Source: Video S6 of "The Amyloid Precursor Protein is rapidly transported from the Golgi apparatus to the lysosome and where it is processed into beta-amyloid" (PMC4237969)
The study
The authors tag amyloid precursor protein (APP) on its cytoplasmic tail with photoactivatable GFP (paGFP), switch it on with a 405 nm laser in the Golgi of live cells, and follow where it goes and where it is cut. Gamma-cleavage would free the paGFP-bearing tail into the cytoplasm.

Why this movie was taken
It examines the Swedish-mutant short construct (βAPPsw-paGFP), which has a raised rate of beta-cleavage, in an SN56 cell (cholinergic cell line) treated for 5 min before imaging with 66 µM nocodazole and 10 µM cytochalasin, used to block transport out of the Golgi. Colours are false: red, GalT-CFP (Golgi); green, activated βAPPsw-paGFP; blue, LAMP1-mRFP (lysosomes). Circles mark the laser targets on the Golgi. Single-panel confocal movie. For about 15 min, irradiation alternates with imaging; then a chase without irradiation, about 30 s between images, to about 1 h on the printed clock. An on-screen label gives the photoactivation state. Scale bar 5 µm.

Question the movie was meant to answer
Under this treatment, where is the green signal found during photoactivation and the chase, and does its amount or distribution change over time?

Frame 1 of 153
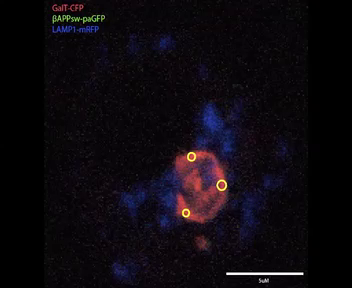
The GalT-CFP-marked Golgi of this SN56 cell is still one compact, curved ribbon about 3 by 5 µm, with one small GalT-positive element apart from it. Around it lie scattered LAMP1-positive late endosomes and lysosomes, some pressed against its edge, where proximity or blur could pass for overlap. APP normally crosses the Golgi and leaves from the trans-Golgi network in carriers that reach the surface, endosomes or lysosomes, largely along microtubules. β-secretase cuts its lumenal side, more readily with the Swedish mutation, and γ-secretase then cuts within the membrane, freeing the cytoplasmic tail.

Here that tail carries paGFP, so 405 nm light at the three Golgi targets will label only the βAPPsw present there. Nocodazole removes microtubules and cytochalasin disrupts actin, which should hold the cargo back. Label that stays on the Golgi would mean retention, label on LAMP1 compartments would mean escape, and a diffuse cytoplasmic haze would suggest tail release by γ-cleavage, although paGFP cannot by itself distinguish cut from intact protein.

No activated βAPPsw-paGFP stands out above noise yet, giving a clean baseline. The intact ribbon fits a brief treatment: in other cells nocodazole takes tens of minutes or longer to scatter the Golgi into ministacks.

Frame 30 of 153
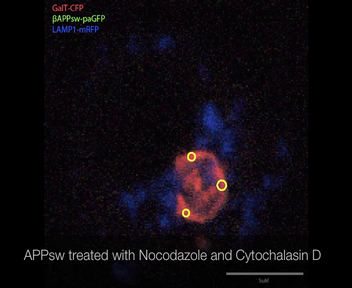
The cell shows no visible change: the GalT-CFP ribbon keeps its outline, every LAMP1 compartment keeps its place, and no βAPPsw-paGFP rises above noise at the three targets, so photoactivation has not yet left a visible mark. This is probably one baseline image held under the title, so the stillness of the LAMP1 compartments cannot be read as drug-arrested motility. The detached GalT element and the lowest LAMP1 compartment look fainter only because the caption shades them.

The title names the actin drug as cytochalasin D, which caps filament barbed ends and stops their growth. Combined with tubulin-binding nocodazole, it should impair both the microtubule tracks for long-range carriers and the actin that helps shape and release carriers at the trans-Golgi network. Neither drug directly inhibits β- or γ-secretase, so βAPPsw held in the Golgi could still be cut there if active enzymes are present.

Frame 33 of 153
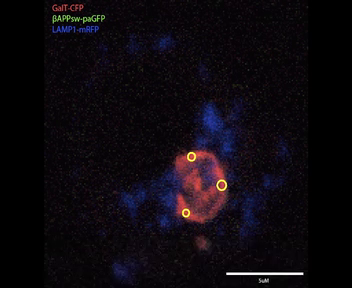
The cell has not changed: the GalT-CFP ribbon, the LAMP1 compartments and even the grain of the background noise are the same as before, so this is still the single held baseline image and no biological time has passed. As the caption clears, the detached GalT element and the lowest LAMP1 compartment regain their earlier brightness, which confirms that their dimming was shading and not loss of protein.

βAPPsw-paGFP remains indistinguishable from noise, both inside the three Golgi targets and across the cytoplasm. That does not mean the Golgi lacks βAPPsw, because paGFP is nearly dark under imaging light until 405 nm light converts it. It does mean that any signal appearing later, on the ribbon, on LAMP1 compartments or as a cytoplasmic haze, can be read against an almost empty background.

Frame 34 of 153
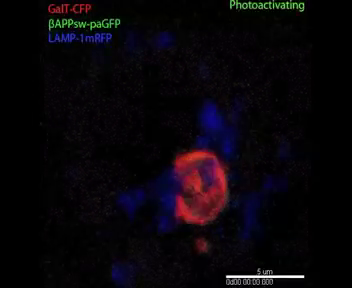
The clock now starts at zero and the label reads photoactivating, so the 405 nm pulses are about to convert the βAPPsw-paGFP lying in the targeted parts of the Golgi. The cell itself has not changed: the GalT-CFP ribbon, its detached element and the LAMP1 compartments sit where they did in the held image, which was therefore probably this same time point. The stronger contrast and smoother background reflect a switch in rendering, not more GalT or less cytoplasmic signal.

No activated βAPPsw-paGFP can be claimed yet. A trace overlies GalT on the ribbon, but the untargeted detached element shows at least as much for its GalT brightness, so this is most simply GalT-CFP signal leaking into the paGFP display. None stands out on LAMP1 compartments or in the cytoplasm. Each pulse converts only the molecules in a small spot, so signal should build over repeated pulses as activated protein spreads within connected Golgi membranes and unconverted protein moves into the targets. How much accumulates will depend on synthesis, exit and cleavage together.

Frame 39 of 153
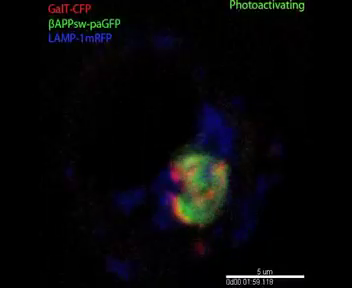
The first round of 405 nm light reveals βAPPsw already present in the Golgi: by 24 s, βAPPsw-paGFP is bright along the upper ribbon, in the lower lobe and in part of the interior. After that jump the Golgi total dips, then climbs by about a third between 48 s and 2 min, returning to its 24 s level, so repeated pulses are adding label. The lower lobe's bright patch softens and the label reaches more of the ribbon by 2 min, probably because activated protein diffuses through connected membranes while further pulses convert more.

The detached GalT element shows no clear βAPPsw-paGFP, consistent with its lying outside the targets and lacking rapid exchange with the ribbon. GalT-CFP weakens by about a quarter on the ribbon, but the untargeted detached element weakens at least as much, so slight defocus contributes and bleaching by the 405 nm light cannot yet be separated from it.

The LAMP1 compartments stay near their places without distinct βAPPsw-paGFP. A faint fringe above the ribbon could be blur, nearby membrane or released tail, but no cell-wide haze has appeared. Retention is the simplest reading so far, though two minutes is short.

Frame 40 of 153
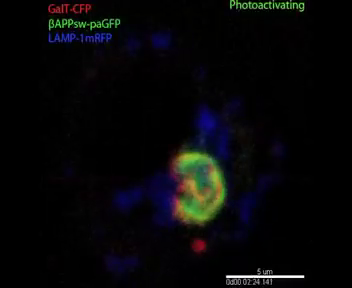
The activated βAPPsw-paGFP is still held in Golgi membranes, and it now traces a nearly continuous band along the upper and outer ribbon and around the lower lobe, largely together with GalT-CFP. This fits spread through connected cisternae plus further conversion. However, the detached GalT element doubles in brightness and several LAMP1 compartments sharpen in the same 25 s, so a small focus shift probably explains much of the ribbon's apparent reshaping and brightening.

The ribbon's GalT-CFP regains much less than the detached element's at the same step, so the ribbon has probably also lost CFP to the 405 nm pulses. Sharply seen, the detached element still carries no clear βAPPsw-paGFP, which strengthens the case that it does not exchange quickly with the ribbon.

A very faint streak lies between the ribbon and the LAMP1 compartment above it. It could be a thin membrane or blur, and does not establish escape. LAMP1 compartments remain without distinct label and no cytoplasmic haze appears.

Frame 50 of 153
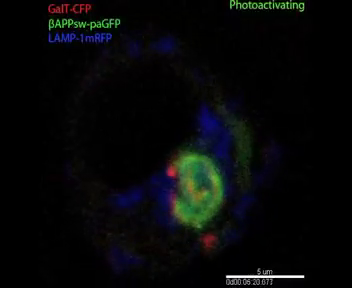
Most activated βAPPsw-paGFP stays on the Golgi, where it levels off from about 2.5 to 5 min and then begins to slip, but a weaker pool is now building in the cytoplasm. A diffuse crescent beyond the nearby LAMP1 cluster strengthens gradually from about 3 min, and by 6 min a very faint haze outlines the large dark region that is probably the nucleus. Gradual spread without visible moving carriers fits tail release by γ-cleavage. However, a small free tail could probably enter the nucleus, so its darkness leaves open ER-resident protein, tail bound to cytoplasmic partners, or stray activation outside the targets. The faint GalT-CFP mixed into the haze also favours caution.

GalT-CFP fades by about a third across the ribbon while the detached element and a rounded GalT spot on the nuclear-facing edge stay bright. That selective loss points to 405 nm bleaching, spread through the connected ribbon and not reaching the separate element. Neither bright spot carries clear βAPPsw, implying limited exchange with the targeted membrane. A small labelled nub forms at the ribbon's lower edge without visibly detaching, and LAMP1 compartments remain without distinct label.

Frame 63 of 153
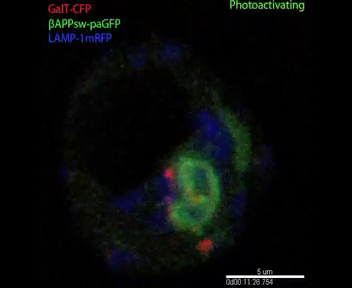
Activated βAPPsw-paGFP still sits mainly in the Golgi, but the balance is shifting: over these five minutes the Golgi loses about a tenth of its signal while the crescent gains well over half again, even though 405 nm pulses continue. Loss from the ribbon, through cleavage, slow exit or bleaching, therefore probably now outpaces conversion of remaining dark protein. The outlying GalT element stays bright, so defocus alone is unlikely.

The crescent beyond the LAMP1 cluster brightens steadily, and a weaker haze now reaches the cytoplasm below the Golgi and around the presumed nucleus. I see no carriers crossing the cell, and the nub on the ribbon's lower edge persists without detaching, so γ-cleaved tail remains plausible. The dark nucleus does not rule it out: in the study's βAPPsw cell without these transport blockers, a stronger smooth haze also spares the nucleus, and in its γ-secretase-inhibited βAPPsw cell label gathers in puncta and at the cell border with little smooth haze. What free tail explains less well is the crescent, since it should even out within seconds. Bound tail, βAPPsw in ER-like membrane, or cytoplasm with fewer excluding organelles could hold it there.

LAMP1 compartments still carry no distinct βAPPsw-paGFP, giving no sign of lysosomal delivery by 11 min. The ribbon also stays compact, without visible scattering into ministacks.

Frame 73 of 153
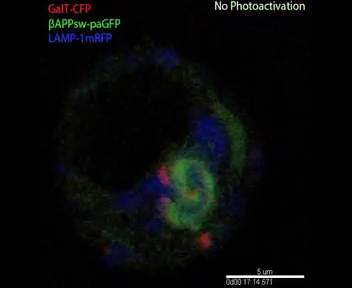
The Golgi has entered the chase: 405 nm pulses stopped by about 15.5 min, so the activated βAPPsw-paGFP pool can now only be redistributed, degraded or bleached. The ribbon continues its slow dimming without a sharp drop at the switch, which suggests late pulses were adding little new label. Even so, it remains the brightest compartment. GalT-CFP on the ribbon, which fell through most of photoactivation, levels off toward its end, as expected if the 405 nm pulses had been bleaching it.

The cytoplasmic crescent peaked at about 12 min, while pulses were still running, and has since lost roughly 15%; the weaker haze persists. Its supply from the Golgi, possibly γ-cleaved tail, therefore no longer exceeds loss and bleaching. Its survival without pulses rules out a need for continued stray activation, though not earlier stray activation.

The nub at the ribbon's lower edge reaches briefly toward the detached GalT element, then fades without a visible carrier leaving. The ribbon's nuclear-facing gap looks more open, probably a modest rearrangement or focus change rather than scattering. LAMP1 compartments shift and round slightly, but gain no convincing βAPPsw label.

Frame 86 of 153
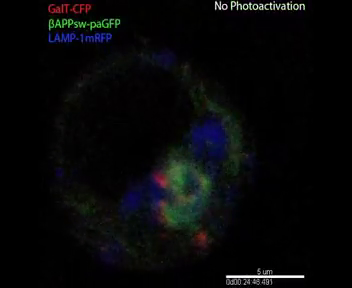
The activated βAPPsw-paGFP pool is now running down in both places it occupies. Over about 7.5 min of chase, the Golgi ribbon and the cytoplasmic crescent dim together at nearly the same pace, 2.5 to 3% per minute, while the weaker haze remains faint. If loss from the Golgi were mainly feeding the cytoplasm, the crescent should hold or grow. The ribbon's GalT-CFP holds steady over the same minutes, so focus drift does not explain the Golgi's loss of βAPPsw. The parallel decline instead suggests paGFP bleaching or degradation. Continued γ-cleavage could still be hidden if released tail is cleared quickly; in HEK cells the APP intracellular domain is degraded by the proteasome (PMC3715505).

The Golgi remains the brightest βAPPsw compartment, compact and with no visible departing carriers, so retention still holds. GalT-CFP stays strong in the outlying spots but shows no clear recovery across most of the ribbon, consistent with little exchange between them. The LAMP1 cluster above the ribbon rounds into a more compact mass, probably by local clustering, yet gains no distinct βAPPsw. Lysosomal delivery therefore does not visibly account for the loss.

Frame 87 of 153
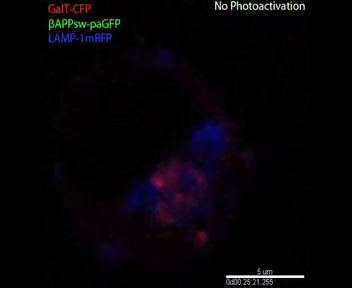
The activated βAPPsw-paGFP has probably not left the cell or been destroyed. Its signal disappears from the Golgi ribbon, the cytoplasmic crescent and the weaker haze together, within 35 s, after many minutes of slow decline. γ-cleavage would move the tagged tail into the cytoplasm rather than empty both pools, and degradation or ordinary bleaching should not clear membrane-held and cytoplasmic protein in one step. A missed or suppressed paGFP channel is the likeliest explanation, and returning signal in a later frame would confirm it. This time point therefore says nothing about loss or transport.

The organelles themselves persist: the bright GalT spots and LAMP1 compartments stay in place, ruling out a gross shift of the cell. Without overlying βAPPsw signal, weak GalT-CFP is visible across much of the ribbon, so the Golgi remains compact. It is only about a third as bright there as before the first pulse, while the untargeted detached element has kept most of its signal, so the ribbon's GalT-CFP fading was real and not just masked by βAPPsw. LAMP1 compartments show no βAPPsw, but here that cannot count as evidence against delivery.

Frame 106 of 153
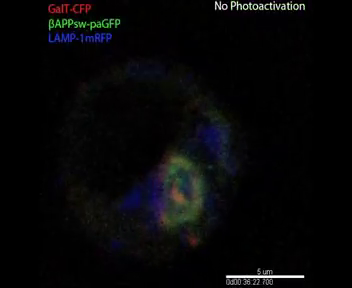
The activated βAPPsw-paGFP is still mostly in the Golgi. Its signal is back on the ribbon, cytoplasmic crescent and haze by about 27 min without new 405 nm pulses, confirming that the previous disappearance was a missed channel. From then until about 33 min the ribbon and the crescent each lose only about a tenth, so net exit or tail release must be slow.

At about 34 min the Golgi changes in one step to a closed ring, with GalT and βAPPsw overlapping around its rim. The bright nuclear-facing GalT spot drops out, the detached element dims and the cell profile narrows at the same step, so the focal plane has probably shifted and the fainter crescent and haze cannot be read as loss. The new section still shows one compact Golgi, not scattered ministacks.

A tiny labelled speck between the Golgi and the LAMP1 cluster appears with this step and fades in place within a few minutes, so it is not evidence of a moving carrier. LAMP1 compartments still gain no distinct βAPPsw, and the nucleus stays dark.

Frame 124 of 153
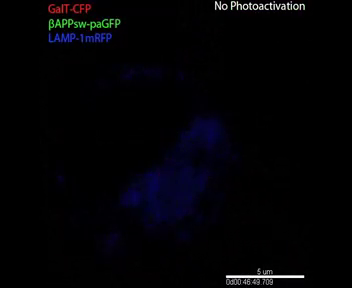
The Golgi still holds most of the activated βAPPsw-paGFP at the last usable view, about 42 min. The label follows the GalT-CFP ring, about a tenth weaker than at 36 min, while the fainter cytoplasmic crescent and perinuclear haze persist. The crescent has not regained the brightness it had before the section changed, and it fades no faster than the ring, so nothing points to label moving from Golgi to cytoplasm; net exit remains slow. βAPPsw vanishes from every pool in several views on either side of the usable ones, and by 46.8 min GalT-CFP is missing too; such abrupt losses are missing channels, not transport or cleavage.

GalT-CFP shows the Golgi still compact at 46 min. One small GalT spot at the far cell edge persists from about 38 min, either a stray element coming into focus or limited dispersal.

With LAMP1-mRFP alone, a diffuse signal fills the Golgi's footprint. It may be newly made LAMP1 in transit or held there, though blur or bleed-through is possible, so βAPPsw–LAMP1 overlap here would not prove lysosomal delivery.

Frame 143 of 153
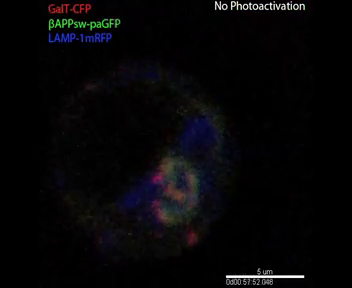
The activated βAPPsw-paGFP is still held mainly in the Golgi about 42 min after the 405 nm pulses ended. It is absent from every pool through 50.9 min and returns to all of them at 51.5 min, so those blanks were again missing channels. Across that nine-minute gap the Golgi lost about a fifth of its label, much the same pace as before. If the blanks mean paGFP was not being excited, imaging bleach alone does not explain the decline, but the movie does not report the laser.

From then to 57.9 min the ring and cytoplasmic crescent dim slightly together while GalT-CFP on the Golgi holds steady, which favours paGFP bleaching or slow turnover over focus drift or net transfer from Golgi to cytoplasm. γ-cleaved tail could still contribute to the haze if it is cleared as fast as it forms.

GalT-CFP-rich spots on the Golgi's nuclear-facing edge and the detached element are bright again yet carry little βAPPsw, so exchange with the labelled membrane remains limited even after nearly an hour. Their recovery supports the earlier focus-shift reading. The Golgi stays compact, with only a few small GalT spots elsewhere. LAMP1 clusters beside it remain without distinct βAPPsw, and the nucleus stays dark.

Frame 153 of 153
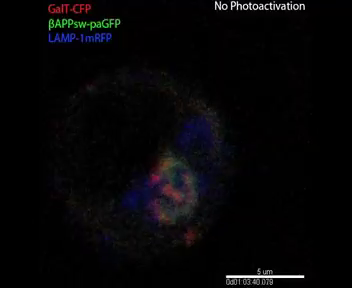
The Golgi still holds most of the remaining activated βAPPsw-paGFP about 48 min after the last 405 nm pulses. From 58 to 64 min the label stays on the GalT-CFP ring but weakens by several per cent, so the ring's interior and upper edge look richer in GalT. GalT-CFP itself does not dim, so focus drift is not the cause; paGFP bleaching or slow turnover is likelier. The cytoplasmic crescent and haze are now so faint that no change in these last minutes can be told from noise, and no other compartment gains label. LAMP1-mRFP dims slightly.

LAMP1 clusters beside the Golgi gain no distinct βAPPsw, and no labelled carriers are seen leaving. The Golgi remains compact, its detached element persists and the nucleus stays dark. Across the chase, the Golgi lost a little over half of its displayed βAPPsw signal and the crescent somewhat more, while the ribbon's GalT-CFP held. The drugs therefore appear to block visible carrier exit, with no visible lysosomal delivery, but the Golgi pool is not constant. The cytoplasmic pool that formed during photoactivation could include γ-cleaved tail made in the Golgi, but showing that would need a γ-secretase inhibitor under this same block or a cleavage-resistant construct; slow loss alone cannot separate cleavage from bleaching.

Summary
APP normally leaves the trans-Golgi network in carriers, and nocodazole plus cytochalasin should deprive these of their tracks and of actin-assisted release. Within 24 s of the first 405 nm pulses, βAPPsw-paGFP lit up on the GalT-CFP ribbon, and by 2 min it had spread over much of it, probably by diffusion through connected membranes plus further conversion. The Golgi signal levelled off from about 2.5 to 5 min, then fell even while pulses continued. From about 3 min a weaker cytoplasmic pool also built up, as a crescent beyond the LAMP1 cluster and a haze around the dark presumed nucleus; the crescent peaked at about 12 min. After pulses stopped, by about 15.5 min, Golgi and crescent declined together at roughly 2% per minute to 64 min, while the Golgi stayed brightest and compact. GalT-CFP on the ribbon held steady through this chase, so focus drift does not explain the Golgi's loss. Abrupt losses of βAPPsw, at about 25–26 min and repeatedly between 38 and 51 min, were missing channels because signal returned. I saw no labelled carriers leave and no distinct lysosomal label.

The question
Partly answered. Activated βAPPsw-paGFP is found mainly on the Golgi during photoactivation (frames 39–63) and the chase (frames 73, 86, 106, 143, 153), with a minor cytoplasmic pool (clear in frame 63) and no distinct label on LAMP1 compartments. The amount does change: the displayed Golgi signal falls by a little over half during the chase and by about 70% from its early peak. The distribution changes modestly: the cytoplasm gains signal during activation, then Golgi and crescent fade in parallel, so there is no visible transfer from one to the other during the chase. Retention without visible lysosomal delivery is well supported for this one cell. Golgi γ-cleavage is neither shown nor excluded, because the paGFP tag does not distinguish cut from intact protein, paGFP bleaching is uncorrected, and there is no inhibitor control under this block. In HeLa cells, blocking export from the Golgi largely prevented APP processing (PMC9352552). Frame 87 and similar blanks should be excluded.

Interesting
First, the cytoplasmic pool is uneven and spares the nucleus. In the study's βAPPsw cell without these drugs a stronger smooth haze also spares the nucleus, while its γ-secretase-inhibited βAPPsw cell shows puncta and a labelled border with little smooth haze, so cleaved tail is a fair candidate. The lasting crescent fits free diffusion less well, and ER-resident βAPPsw, bound tail or stray activation may contribute. I am confident of the pattern, not of its cause; these are single cells. An ER marker, photobleaching recovery, a γ-secretase inhibitor added to this block and pulses placed off the Golgi would separate these.

Second, the detached GalT element and nuclear-facing GalT spots carry little βAPPsw for an hour, and the detached element kept most of its GalT-CFP while the pulsed ribbon lost about two-thirds. Both suggest slow exchange with the labelled ribbon. I am moderately sure. Activating the detached element directly would show whether βAPPsw is present there, and bleaching its GalT-CFP would measure exchange.

Third, the Golgi stays compact, about 3 by 5 µm, for over an hour in nocodazole, while the LAMP1 cluster above it rounds up until about 33 min and then broadens again. Microtubules may be incompletely lost, or actin disruption may hinder dispersal. Compactness is clear; the clustering is less so because focus shifted. Tubulin and actin staining, single-drug treatments and z-stacks would test this.

